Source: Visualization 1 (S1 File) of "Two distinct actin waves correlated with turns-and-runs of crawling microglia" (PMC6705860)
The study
The authors film primary microglia, harvested from cultures of newborn (postnatal day 1-2) Sprague Dawley rat cerebral cortex, and use several kinds of microscopy to examine actin dynamics and how these cells move.

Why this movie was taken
It is part of the basic description of free movement. The cells are plated at very low density on poly-D-lysine coated coverslips, so that they do not interact, with no external stimulus and no drug. This is label-free phase-contrast microscopy at 37°C and 5% CO2; grey levels are not a fluorescent marker. There is one panel. The blue dot and blue line are overlays, not explained in the caption; they are most likely the tracked centroid of the cell body and its path since the start. The printed clock runs from 0.0 to 87.5 min, about 0.5 min per frame over 176 frames (the paper gives a 15 s acquisition interval, so frames may have been skipped). No scale bar is visible in the frames supplied.

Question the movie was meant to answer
How does a single unguided microglial cell move over a flat surface, and how do its path, shape and edge change over time?

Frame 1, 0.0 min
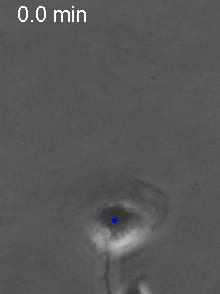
Microglia are the brain's resident immune cells, and a lone one on poly-D-lysine must find its direction from within, since it has no chemical gradient or neighbours to guide it. Crawling cells of this kind generally push forward by Arp2/3-driven actin assembly under the membrane of a thin lamellipodium, grip the substrate through adhesions, and use myosin II to contract and free the rear. Poly-D-lysine holds cells mainly by charge, so integrin engagement here probably depends on serum or secreted proteins. The movie tests whether these parts stay coordinated without outside cues: does the cell hold one front, or keep remaking it?

The cell already looks polarized. Its thick body, which probably holds the nucleus, is phase-dark with a bright halo along the side nearer the tail. A broad, very thin sheet fans out from the opposite side and one flank, its curved rim faint because so little cytoplasm lies there. From the rear runs a slender process, either a tail or a retraction fibre still stuck to the substrate. This layout predicts travel away from the tail, though one frame cannot show movement. A second refractile object lies near the process; whether it is another cell or part of this one is unclear.

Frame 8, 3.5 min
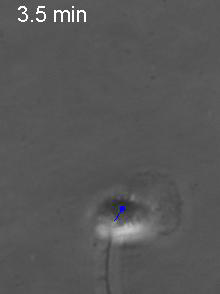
The microglia is crawling, and it is steering as it goes: its lamellipodium keeps advancing most strongly on one flank, so the body moves obliquely, forward and toward that side, and not straight away from the tail as I predicted. The flank rim gains roughly twice as much ground toward that side as the body does, while the body moves continuously and slows only a little, so a wider thin sheet opens between them. Protrusion is therefore outrunning body translocation. Probably Arp2/3-driven assembly at the rim is fast, while adhesion and myosin-based contraction bring the body along more slowly. The rim briefly looks folded or doubled early on, suggesting a ruffle where membrane lifts instead of gripping.

The rear margin follows the body, but the slender process stays where it was and is exposed over a greater length, which fits a tether still stuck to the substrate. The second refractile object moved out of view, so it is more likely a separate cell than part of this one.

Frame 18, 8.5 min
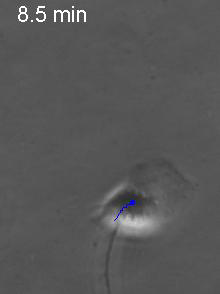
The microglia is reshaping its front while it keeps crawling. The lamellipodium's forward rim gains ground, mostly after 5 min, while the flank rim folds into a loop-like ruffle at about 5 min and then advances only in fits. Its rearmost part fades from view, so it has either withdrawn or thinned too far to see. The widest protrusion now lies between forward and flank, so actin assembly is probably shifting along one continuous edge, with no new front being started.

The body moves more slowly than before, and its path bends toward the flank. That is where the sheet reached earlier, so the body may be following older adhesions with a delay. On the side away from the sheet, the margin straightens and brightens as its rear corner draws to a point, suggesting a non-protruding edge under tension and pinned at that corner. The slender process swings at its base with the body while its far portion stays put, strengthening the tether reading.

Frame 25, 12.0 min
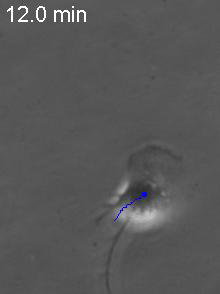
The microglia is now narrowing and turning its front: the forward rim of its lamellipodium advances steadily, while the flank rim pulls inward, mostly between 9.5 and 11 min. Protrusion has become a smaller, forward-facing fan. This supports the earlier idea that actin assembly shifts along one continuous edge without a new front starting. Assembly has probably dropped at the flank, letting retrograde flow carry that rim back, although a remnant too thin for phase contrast could persist there.

The body moves faster after about 9.5 min, as the flank withdraws, so contraction there may be helping to pull it. Its path still runs obliquely toward the flank, lagging the new front direction.

The pinned rear corner draws out into a second, short process as the body leaves and becomes more compact, while its tip barely shifts. The microglia thus seems to drag against two attachments. The older tether bends further as its base follows the body, so it is probably flexible and not pulled straight by high tension.

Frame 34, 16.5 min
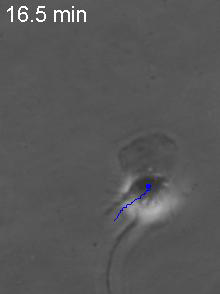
The microglia is now bringing its body into line with its new front. Its forward rim keeps gaining ground and the lamellipodium widens toward the side away from the old flank, while the flank end draws slightly inward. The steering has therefore swung back from its early bias, probably by further redistribution of Arp2/3-driven assembly along the same edge. The rim does not advance smoothly: it flattens near 13.5 min and looks folded or notched at 15 min before becoming smooth again, which suggests parts briefly lift or retract as ruffles and then re-extend.

The body keeps moving throughout, with a mild slowing around 13.5 to 15 min, and its path turns from strongly oblique to mostly forward at about 13.5 min. The tracked dot stands still and then jumps, but the body under it does not. The turn comes several minutes after the front made it, supporting the idea that the body follows the sheet with a delay.

The short second process shortens toward the body, mostly after 15 min, so that attachment is probably slipping or peeling. The long tether still holds: its base follows the body and curves more sharply, while its far portion stays fixed.

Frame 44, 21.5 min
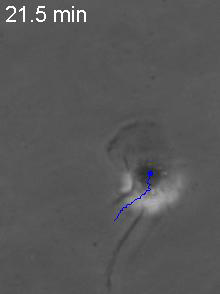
The microglia has brought its body into line with its forward front, while the front itself is already turning again, now away from the old flank. The body travels nearly straight forward at a fairly even pace, matching the rim's net forward gain, so protrusion and translocation are more closely coupled than before. The lamellipodium first rounds out, then from about 19 min extends toward the new side, while its old-flank edge becomes faint, through either thinning or withdrawal. Actin assembly has probably shifted along the same edge again. By 21.5 min the new side ends in a dark point with a notch behind it, perhaps a thickened fold or ruffle. If the delay seen earlier holds, the body should bend that way next.

The body rounds up while the short process fades back to roughly half its length by about 18 min and then holds. Its outer part has either retracted or become too thin to see. The long tether loses much of its curve as its base advances, so its slack is being taken up and its tension is probably rising. Its far end comes into view at about 20 min as a dark swelling, so this tether has a terminal attachment here and has begun to draw in.

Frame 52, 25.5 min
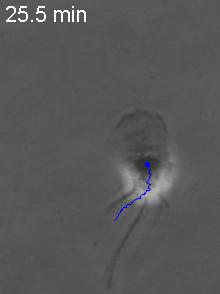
The microglia abandons its turn and refocuses protrusion straight ahead. The new-side lobe smooths into a rounded edge by 22 min, so the dark point was probably a transient fold. From about 24 min that edge fades and draws inward while the forward rim advances and a sharp rim reappears toward the old flank, leaving a narrower, dome-shaped lamellipodium. The forward rim scallops at 23.5 min before smoothing and gaining most of its ground. Dark arcs behind it are probably ruffles or folds, perhaps carried rearward by retrograde flow. A small ring forms within the sheet at 24.5 to 25 min, possibly a dorsal ruffle closing on itself.

The body advances steadily and veers only slightly toward the new side from about 22 to 24 min, weak support for delayed following.

The cell also narrows, and a short spike appears on its old-flank margin from about 23 min, probably membrane left attached as that side contracts. A separate thin strand emerges at the rear on the same side by about 25 min. The short rear process keeps its visible end in place while its base is uncovered, so it is still attached. The long tether also holds: its swollen far end barely moves and the strand straightens slightly more.

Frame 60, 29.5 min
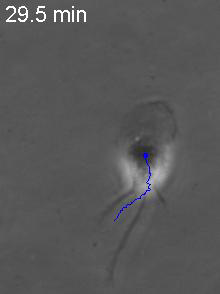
The microglia is swinging its lamellipodium back toward the old flank while its body still drifts slightly toward the opposite side. The rim squares off into a corner on the old flank at 27 min, and most of the sideways gain follows after 27.5 min. The opposite edge stays faint, so actin assembly has probably moved along the same continuous edge again. The body's veer matches the lobe abandoned several minutes earlier, which strengthens the case for delayed following.

The dark arcs in the sheet fade by about 27 to 28 min, as expected of transient ruffles. A small refractile spot appears just ahead of the body by about 27 min, almost exactly where the ring stood two minutes before, and persists while the body closes on it. A macropinosome formed by a closing ruffle would do this, but phase contrast cannot identify it.

The rear tapers as the body advances, exposing the third process at the old-flank rear; the flank spike has been absorbed. The long tether is starting to let go: its far end now draws cellward about as fast as the body advances, so the cell is trailing it and no longer paying it out. The short process does the opposite, reappearing outward along its earlier line. Either a strand too thin to see was still there and is thickening, or the process is growing back.

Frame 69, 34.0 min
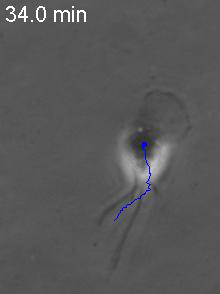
The microglia is pulling in rear attachments while its lamellipodium turns further toward the old flank. The third process shortens progressively to a stub, so its grip has probably failed under contraction. The long tether's far end keeps moving cellward at nearly the body's own pace, which makes this real withdrawal and not just thinning. The short process continues to extend outward until about 33 min and ends, dark and bent, almost where its tip stood near 15 min. Returning to the same point suggests that a thin strand stayed anchored there and has refilled, though regrowth along an adhesive trail is possible.

The rim gains sideways until about 31 min, then mostly forward after 32 min, as the opposite edge draws in. The sheet becomes an offset lobe, again pointing to actin assembly moving along one edge. Arcs inside it at 31 to 32 min fade quickly, like the earlier ruffles.

The body keeps advancing, somewhat more slowly than in the previous minutes; the late stall of the tracked dot is not shared by the body. Its veer away from the lobe stops and it heads straight forward, but it has not clearly turned, so delayed following remains unproven here. The refractile spot now travels with the body, which fits a vesicle or an attached particle.

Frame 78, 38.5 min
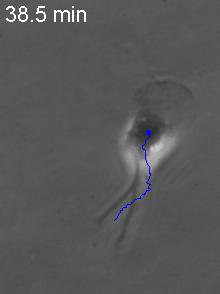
The microglia is turning its body toward the old flank, several minutes after its lamellipodium swung there. The body moves continuously and slightly faster than before, and its path leans progressively toward that side, most clearly from about 36 min, strengthening the case for delayed following. Its old-flank margin straightens into a slanted edge, probably a non-protruding border under tension.

The front has already changed again. The flank side of its rim fades after 35.5 min while the forward rim advances and broadens away from the old flank, making a wider cap. Actin assembly has probably shifted back along the same edge.

The long tether's withdrawal accelerates: after about 36 min its far end draws cellward at roughly twice the body's speed, so the strand is now truly shortening and its last adhesion has probably given way. The third process's stub disappears. The short process keeps its tip anchored and straightens, so it may now bear more load. Further refractile spots join the first near the body's front; they are probably vesicles, but their origin is unresolved.

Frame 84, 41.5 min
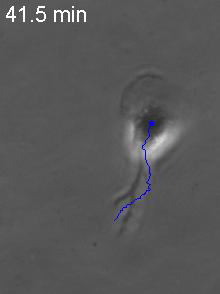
The microglia is swinging its lamellipodium away from the old flank again while its rear lets go. Until about 39.5 min the sheet is a broad cap. Its old-flank rim then draws in and fades, while the opposite edge sharpens and pushes out sideways, mostly after 40 min, with a smaller forward gain. Actin assembly has probably moved along the same edge once more. The body advances fairly steadily but still leans slightly toward the old flank, so it follows an earlier front direction and now diverges from the new one, as delayed following predicts.

The short rear process finally loses its anchor: its tip holds until about 40 min, then pulls quickly cellward and the strand kinks. It had straightened beforehand, so rising load probably broke its adhesion, though adhesion turnover could also have freed it. The long tether keeps shortening more gradually. With both retracting, the body should meet less drag, and it does move modestly faster from about 40.5 min, though the front is turning at the same time.

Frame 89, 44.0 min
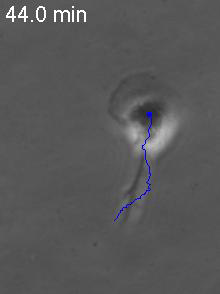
The microglia is committing its lamellipodium to the side away from the old flank. Its side rim expands steadily after about 42 min and curls back to meet the body at a sharp corner, while the forward rim gains little, so actin assembly is probably now concentrated at the side.

The body advances forward about a third faster than in the ten minutes before its anchors failed, its quickest stretch since about 12 min. It stops leaning toward the old flank and bends slightly toward the new lobe from about 42 to 43 min, some three minutes after the front turned. That fits delayed following, but the bend is still small. The body also becomes shorter and broader, and its slanted old-flank corner rounds off, suggesting that contraction is gathering in the rear and that edge tension is redistributing.

Both rear strands keep retracting: the kinked tip draws cellward gradually and the other far end shortens and fades. This slow withdrawal suggests active contraction or progressive peeling, more than a single elastic recoil. The modest gain in speed as these anchors go fits some release of drag, but the broad new lobe could equally have added traction.

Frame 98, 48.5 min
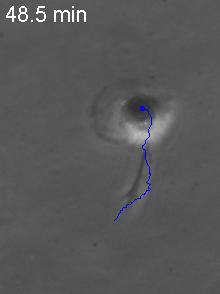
The microglia now turns its body decisively toward the side away from the old flank, completing the bend that had only begun by 44 min. Its body keeps moving through the turn: it still heads mainly forward until about 45 min, swings over within roughly a minute and a half, then travels almost purely sideways, slowing a little as it goes. The lamellipodium committed to that side around 40 to 42 min, so a lag of roughly four to five minutes strongly supports delayed following.

The front keeps rotating too. Its side rim fades and looks patchy at 45.5 min, probably a brief ruffle, then sharpens, pushes outward and wraps toward the rear, while the forward rim weakens and draws back slightly. Actin assembly has probably shifted further along the same edge.

The rear margin pulls up, the body rounds, and the old-flank margin draws out to a forward corner, so that side may be becoming the new rear. The kinked strand tip now holds nearly still, so the withdrawal I described as continuing has paused, perhaps at a remaining adhesion.

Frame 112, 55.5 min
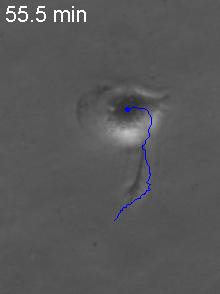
The microglia completes its repolarization: the old-flank margin becomes its new rear as it crawls almost purely sideways, roughly at a right angle to its earlier route. That margin's corner draws out into a tapered tail, clear by 51 min. Its tip barely shifts while the body moves away, so it is probably still adherent and the body is contracting away from it.

The side rim advances fairly steadily until about 54.5 min, and the body follows at an even, slightly slower pace, slower than its earlier forward run. The tracked dot leaps at 52 to 53 min, but the body and the refractile spot at its front do not. Protrusion and translocation thus stay fairly well coupled, with the adherent tail perhaps holding the overall speed down.

By 55.5 min the rim's rear-facing part has faded, while dark folds, probably ruffles, appear at its forward corner. Actin assembly may be shifting forward again, although no clear forward gain follows yet.

The older strand's tip creeps cellward, and its base no longer follows the body closely. Whether it remains joined to the cell is unclear, partly because the track overlay covers the junction.

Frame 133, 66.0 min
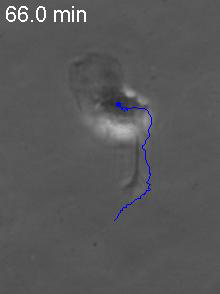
The microglia largely dismantles its side-facing front and rebuilds a lamellipodium obliquely forward. The side rim fades, and by 59 min only a small patch remains visible at the corner where dark folds had appeared, so those folds did foreshadow the turn. From that patch a narrow-based fan starts to expand at about 59.5 min and grows steadily to 66 min, finally widening back along the flank. Actin assembly probably collapsed over most of the old rim, survived at the corner and then spread; this is a sharper reset than the earlier gradual shifts.

The body slows to its lowest speed so far from about 57 to 63 min, the period in which it has only a small front, then picks up and moves obliquely toward the new fan, another case of delayed following. Meanwhile the tapered tail shortens progressively from about 59 min and is nearly absorbed by 66 min. Its release may have freed the body, or the enlarged fan may simply have gained enough traction.

The older strand's base shifts with the body while its far end stays nearly fixed until about 64 min, so it probably remains joined to the cell after all.

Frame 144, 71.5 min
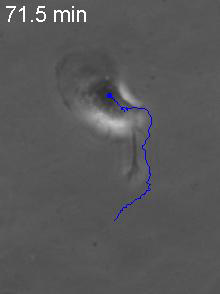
The microglia now crawls steadily along the oblique course its new fan had set, while the fan itself begins to turn toward the side away from the old flank. The lamellipodium's rim gains ground forward and sideways until about 69 min. By 70.5 min its forward part fades while the side rim looks uneven and pushes outward. It then smooths into an arc that reaches back toward the rear, so actin assembly is probably shifting along the same edge again. The body keeps a constant oblique heading without clear pauses and has not yet bent toward the newest front.

The opposite margin smooths into a concave edge running to a rear corner. That shape suggests a non-protruding border under contractile tension, still held at the corner where the tail was absorbed.

The older strand loses its hooked end, shows a forked tip from about 68 min, and shortens cellward. The cell is probably peeling it off gradually, with small adhesions still resisting at the fork. Its base again shifts with the body, supporting continued attachment to the cell.

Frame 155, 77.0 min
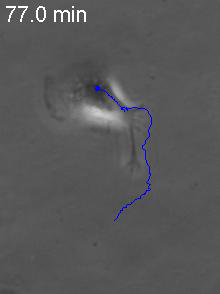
The microglia turns its front fully to the side away from the old flank, and its body follows after a few minutes. The lamellipodium's forward rim becomes hard to see, through thinning or withdrawal, while its side rim looks uneven and folded from about 72.5 to 74 min, probably ruffling. The side rim then pushes outward, fades briefly near 76 min and returns as a sharp arc farther out and closer to the rear. Actin assembly has probably continued to shift along the same edge.

The body keeps moving at a modest, fairly even pace, and its path bends from oblique to mostly sideways at about 73 to 75 min. The front began this turn around 70.5 min, so a lag of about three to five minutes again supports delayed following.

Short, fine strands show along the rear margin as it draws up, and another slants from the rear corner by 75 min. These are probably retraction fibres left at small adhesions. The older forked strand shortens until about 75 min and then nearly holds, so its grip is still yielding slowly.

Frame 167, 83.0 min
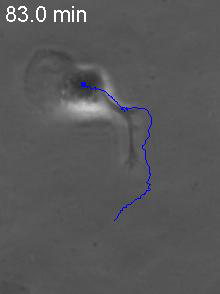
The microglia keeps carrying its body toward the side away from the old flank while its front rotates obliquely forward again. The lamellipodium's side rim weakens by 78 min and looks smaller and uneven at 79 min. It then re-forms as a sharp rim with a forward corner at 80 min and expands into a rounded lobe, gaining mostly forward ground after 81 min as its rear-facing part fades. Actin assembly has probably shifted along the same edge; faint inner arcs from 82 min may be ruffles.

The body is slow until about 79.5 min, while the front is small, then moves somewhat faster as the lobe expands, still going almost purely sideways behind the earlier front direction. It leans forward only slightly at 83 min, so its response to this turn remains unproven. Its forward margin rounds and gains a halo, suggesting a thicker, non-protruding border beside the lobe.

The rear corner draws out into a bent tail continuous with the older strand, strengthening the case that the strand belongs to this cell. The forked end barely moves, so its adhesions still hold. Far behind the tail, the thin curved rim of what is probably another microglia enters the field at about 79 min, too distant for contact.

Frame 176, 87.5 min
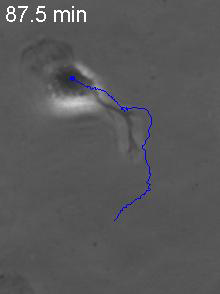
The microglia keeps crawling mainly sideways although its lamellipodium turned obliquely forward around 80 to 81 min. The body moves without clear pauses and its path has bent forward by only a few degrees, so delayed following is not established for this last turn; the movie may end too soon, or the tail may be holding the rear. The lamellipodium's side rim is sharp at 84 min, then weakens while the forward rim gains ground. By 87 min the sheet is a narrower lobe with dark, uneven folds, probably ruffles; assembly has probably concentrated forward again.

The old-flank margin straightens into a slant and the body tapers into its tail, suggesting a contractile, non-protruding border. The tail's bend stays fixed while the stretch nearest the body lengthens, so the bend is probably an adhesion site. The forked tip shortens again, slowly. The other cell's rim stays at the edge of the field, far behind.

This microglia thus never settles on one course: it repeatedly remakes its front, mostly along one continuous edge, and its body usually follows about five minutes later. Actin and myosin's roles remain inferred, because neither is labelled here.

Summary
The lone microglia moves by a repeating cycle: a thin lamellipodium advances, the thick body follows minutes later, and rear strands stay attached until they retract. Its sheet first spreads forward and over one flank, so the body travels obliquely that way until about 16 min. From about 16 to 45 min the body goes mainly forward while the lamellipodium swings from side to side. The long tether's far end starts to trail in from about 25 min and retracts fast after 36 min. The short rear process fades back by 18 min, reappears outward to its old anchor point by about 33 min, and finally lets go near 40 min. The front then commits to the opposite side, and the body turns almost at a right angle by 46 to 55 min. Most of that front collapses by 59 min, while the body slows to its minimum. A new fan grows from a surviving patch by 66 min, and the body continues obliquely and sideways, drawing out a bent tail by 83 to 87.5 min. Arp2/3-driven assembly, adhesion and myosin II contraction probably power this cycle, but none is labelled here.

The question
The movie answers this partly. For this one cell, it clearly shows locally persistent but wandering crawling: net displacement is roughly 70% of the path once the jitter of the tracked dot is smoothed out, with a marked turn around 45 to 50 min (compare 38.5 and 66.0 min). Several apparent steps and pauses belong to that dot; the body itself moves fairly evenly, fastest near 9 to 12 and 40 to 44 min and slowest near 57 to 63 min. The cell keeps a polarized layout while its sheet broadens, narrows, ruffles and shifts, usually along one continuous edge (21.5, 38.5, 66.0 and 87.5 min). The body rounds when it gathers in its rear and tapers where the rear stays attached (87.5 min). One cell cannot show how typical this is, true speed needs a scale, and unlabelled phase contrast at 0.5 min intervals cannot reveal the mechanism, separate ruffles from dorsal waves, or confirm the sheet's faintest limits.

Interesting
1. The body follows front turns after about four to six minutes: across the movie, front and body headings match best at that lag, notably around 40 to 47 min and 70 to 75 min. The last turn, after 80 min, is not clearly followed. New adhesions may need to mature before contraction redirects the body. I am fairly sure of the lag in this cell and less sure of its cause. Measuring the lag in many cells, with labelled paxillin and mild myosin II inhibition, would test this.

2. The front usually slides along its edge, but between 59 and 66 min it regrows from a small surviving patch. That patch may retain Rac or Arp2/3 activity and so carry a memory of polarity. This is a guess, since thin sheet could be invisible. TIRF imaging of F-actin with a Rac biosensor, then local Rac photoactivation, would test it.

3. As the rear strands retract around 36 to 44 min, the body moves about a third faster than in the preceding ten minutes. Rear drag may therefore slow translocation modestly. Confidence is low, because the front turned at the same time and the body was as fast near 9 to 12 min with its tethers attached. Laser cutting of single strands and traction force microscopy would separate these effects.

